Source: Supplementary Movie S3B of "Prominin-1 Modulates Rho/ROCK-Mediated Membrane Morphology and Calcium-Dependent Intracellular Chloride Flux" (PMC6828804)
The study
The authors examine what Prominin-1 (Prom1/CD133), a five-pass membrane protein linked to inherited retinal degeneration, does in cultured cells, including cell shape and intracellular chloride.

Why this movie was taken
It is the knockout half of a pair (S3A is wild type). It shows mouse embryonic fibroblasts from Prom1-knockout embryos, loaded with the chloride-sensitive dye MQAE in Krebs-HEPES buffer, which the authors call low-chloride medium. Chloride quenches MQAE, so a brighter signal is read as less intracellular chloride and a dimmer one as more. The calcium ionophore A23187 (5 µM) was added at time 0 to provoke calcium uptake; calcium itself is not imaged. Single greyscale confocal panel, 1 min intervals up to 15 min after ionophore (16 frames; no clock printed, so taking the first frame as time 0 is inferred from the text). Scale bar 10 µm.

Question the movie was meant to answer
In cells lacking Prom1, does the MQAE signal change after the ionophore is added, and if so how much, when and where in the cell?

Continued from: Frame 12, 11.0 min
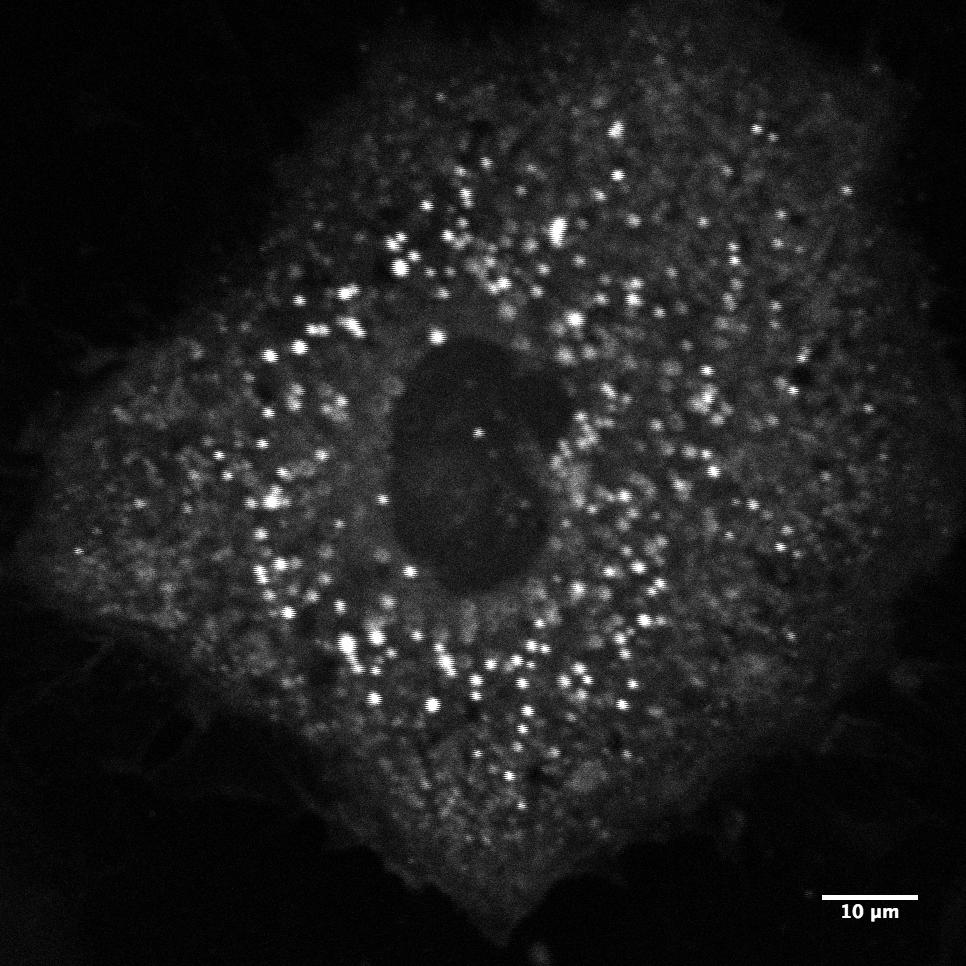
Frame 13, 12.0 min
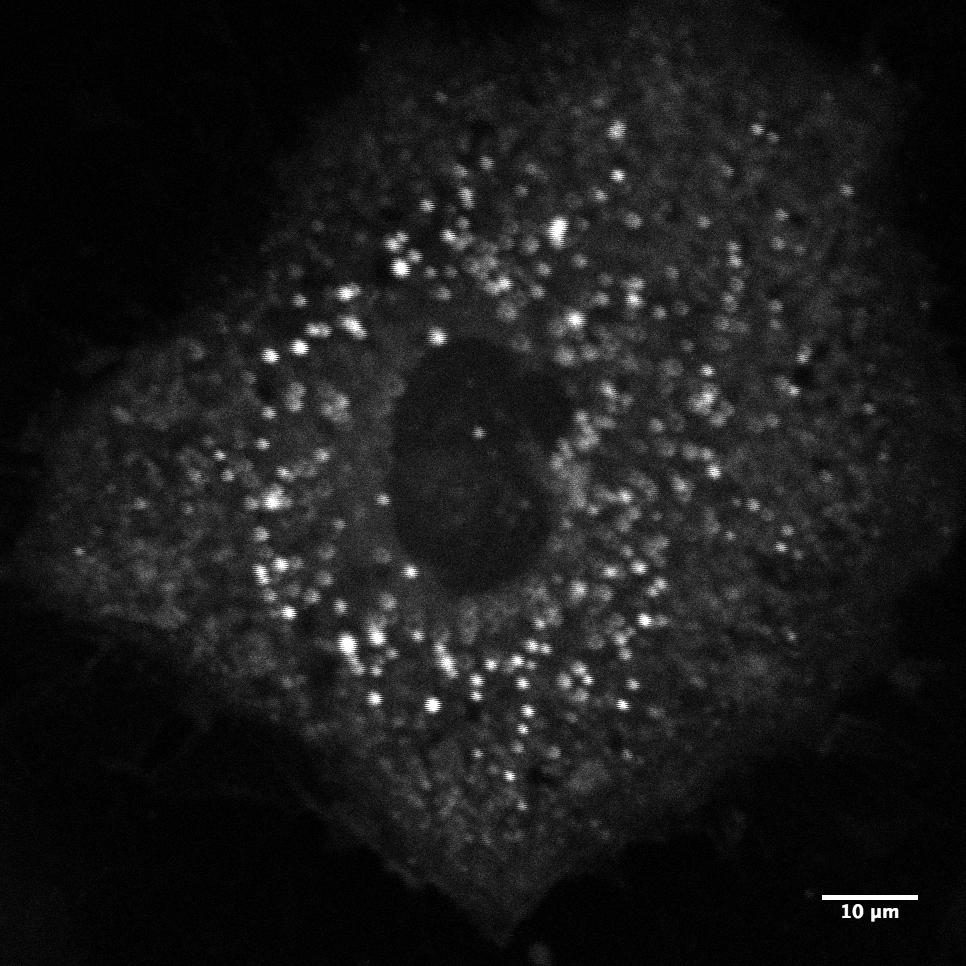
The knockout cell's vesicles lose nearly another third of their peak MQAE signal in this minute, including those around the nucleus, but this is probably not a chloride change. Nearly every vesicle remains in place while broadening into a softer disc, and even the isolated punctum over the nucleus dims and blurs. A simple chloride rise would quench vesicles without widening them, so further focal drift fits best.

Osmotic swelling is the main biological alternative: A23187 exchanges calcium for protons, and ion and water entry could enlarge endolysosomes and dilute their dye. Vesicles had already been widening slowly, from about 0.7 µm apparent diameter at 3 min to nearly 1 µm, and the nuclear border blurs only slightly now, so swelling stays open. The simultaneous softening across the cell, along with the thin margin, still favours defocus for this sudden step.

Cytosol and nucleoplasm dim by about an eighth in the same minute, and the faint signal outside the cell falls by a similar fraction, so part of the drop is probably optical. Vesicle contents are not visibly flooding the cytosol and no late chloride efflux appears. Vesicle transport still looks stalled, and the spread outline is unchanged, without blebbing or gross shrinkage.

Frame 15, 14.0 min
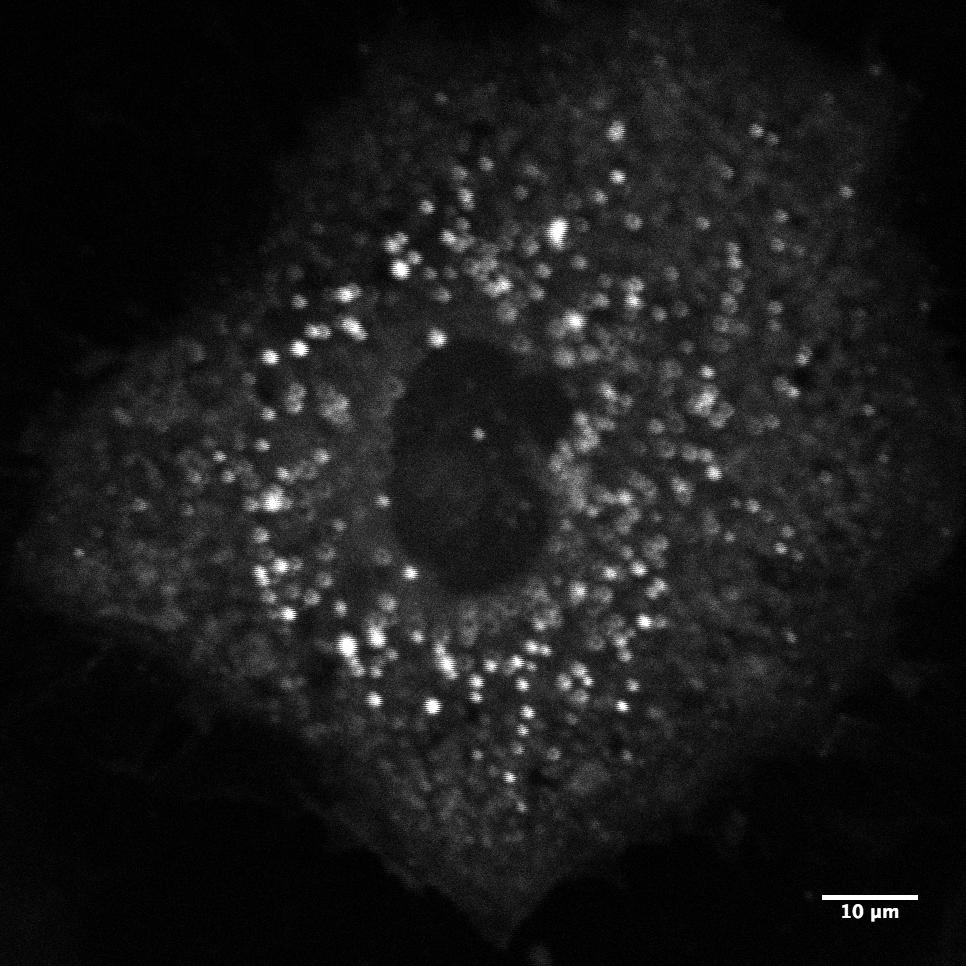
The knockout cell stays in its late plateau from 12 to 14 min, with no delayed rise in MQAE signal to suggest chloride efflux. Cytosol and nucleoplasm remain flat, the nucleoplasm now slightly below its starting level, while the brightest vesicles around the nucleus keep their signal. Calcium-activated channels would normally respond within seconds to minutes of calcium entry, so a large cytosolic response now looks unlikely under these conditions. That could reflect loss of Prom1, but also failed calcium entry or chloride uptake balancing efflux; a calcium readout and wild-type cells are both needed to separate these.

Fainter vesicles, mostly in the thin margin, soften slightly further and some look like discs with dim centres. Continued focal drift could explain this, although swelling or dye held at vesicle membranes could look similar. The vesicles keep their mutual arrangement, so transport still appears stalled, and their contents show no sign of spilling into the cytosol. The cell remains spread, without blebbing or retraction.

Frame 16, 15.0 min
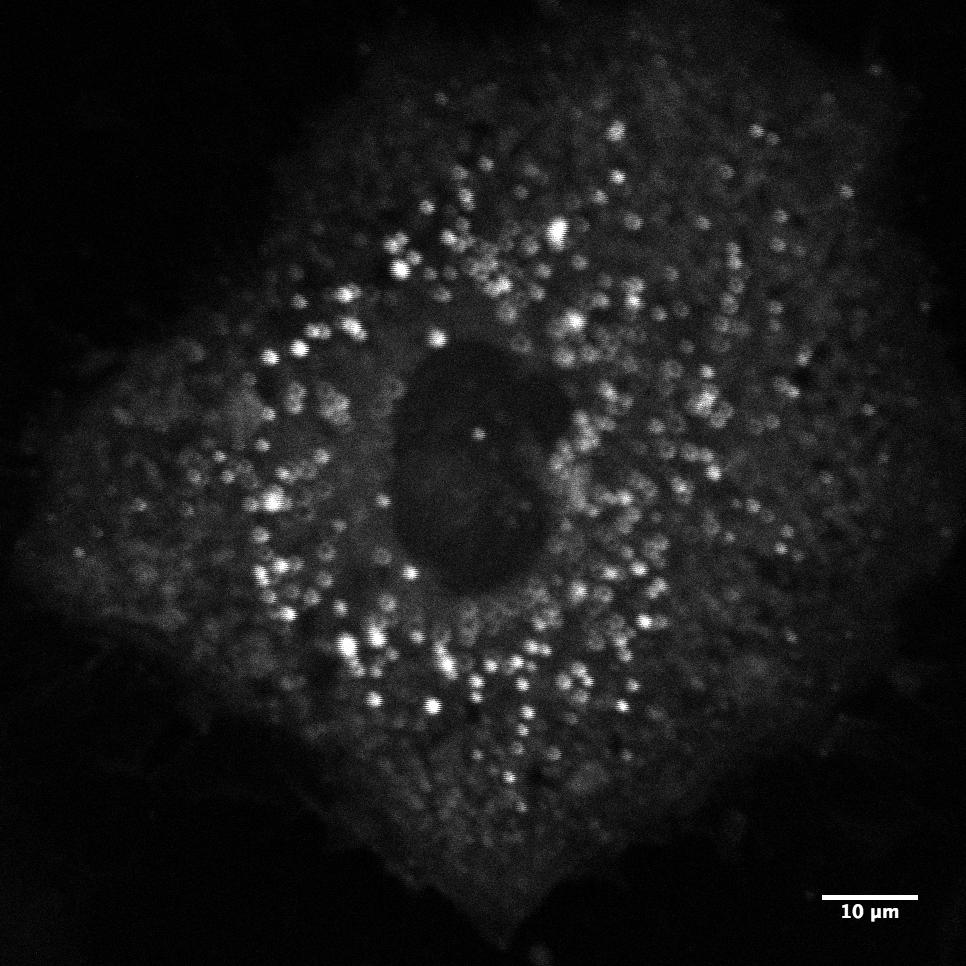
The knockout cell ends the recording on its late, lower plateau, with no MQAE rise in cytosol or nucleoplasm from 14 to 15 min. The vesicles around the nucleus keep their brightness and arrangement, so transport still looks stalled and their contents stay enclosed.

One hazy patch, several micrometres across, appears among the vesicles on the tapering-process side of the nucleus. Dye freed by a burst vesicle should disperse through the cytosol within seconds, and neighbouring vesicles persist, so an out-of-focus organelle or body is more likely. With no later frame, its fate is unknown.

Many fainter vesicles look like dim-centred rings, which fits defocus, swelling or membrane-held dye.

Over 15 min, this cell's clearest response was vesicular, building mainly to 7 min and losing about half its peak between 9 and 12 min. Nucleoplasm rose by about a third at 2 min but ended about a tenth below its start, so a large, sustained cytosolic chloride loss is unsupported. In the wild-type companion movie the nuclear signal more than doubled over the same time. That contrast fits a missing response without Prom1, but more cells and proof of calcium entry are needed.

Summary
A fibroblast sets cytosolic chloride by balancing uptake (largely NKCC1) against exit through KCC cotransporters, exchangers and channels. In many cells, raised calcium opens chloride channels such as TMEM16 proteins. In low-chloride medium this should favour efflux, unquenching MQAE in cytosol and nucleus together.

This Prom1-knockout cell began with weak, diffuse signal and almost no bright puncta. At 1 min its thick centre lost over half its signal while the thin margin barely dimmed, so that dip was probably focal. At 2 min nucleus and cytosol overshot their start. The sustained response was vesicular: puncta roughly doubled from 2 to 3 min and built until 7 min, while the nucleoplasm slipped back. From 9 to 12 min vesicles lost about half their peak, and cytosol, nucleus and the faint signal outside the cell fell by about a fifth, probably in part through focus or illumination. Many vesicles ended as discs or dim-centred rings. Traceable vesicles barely moved. The cell stayed spread, without blebbing or gross shrinkage, so simple lysis does not explain the response.

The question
Yes, MQAE signal changes, but mainly in vesicles. From 0 to 7 min, vesicle contrast grows about twentyfold. Between resolved puncta, signal rises about half beside the nucleus and threefold in the thin margin, where unresolved vesicles and focus may contribute. Nucleoplasm, the cleanest region, gains a third at 2 min, a fifth at 7 min, and ends about a tenth below its start. A whole-cell average would therefore mix vesicular and cytosolic signal.

The wild-type companion (S3A) differs: its vesicles are bright from the first frame and its nuclear signal more than doubles by 15 min. One cell each, partly with abrupt focal steps, supports a weaker cytosolic response without Prom1 but does not prove it. How much is only partly answered, because focus shifts, about half of the bright inner vesicles saturate, and there is no calibration, pre-ionophore baseline or calcium readout.

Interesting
1. Vesicles gain signal while the nucleus hardly does. Lysosomes normally hold more chloride than cytosol (PMC5526669), so simple quenching should make them dim. They may be losing luminal chloride as A23187 disturbs proton gradients, or gathering dye or fluorescent ionophore. I am confident of the pattern, but not of its cause. Test with LysoTracker and mitochondrial markers, ionophore without MQAE, vehicle, bafilomycin, and a ratiometric or lifetime chloride sensor targeted to endolysosomes.

2. Most bright vesicles keep their positions from 3 to 15 min, typically to about 0.1 µm. Calcium overload or ATP loss may have stalled motor transport. I am confident of the low net movement; arrest is a guess, because 1 min sampling misses short runs and earlier motion is unknown. Track vesicles every second before and after ionophore, with calcium chelation and an ATP sensor.

3. Vesicles widen gradually, from about 0.7 to 1 µm apparent diameter, and dim-centred rings become common by 15 min. Defocus explains part of this, but the vehicle-control companion cell (S5A) shows crisp vesicle rings beside a sharp nuclear rim, so swelling or membrane-held dye deserves moderate weight. Take focus-stabilised z-stacks with a LAMP1 membrane marker and a luminal dextran.

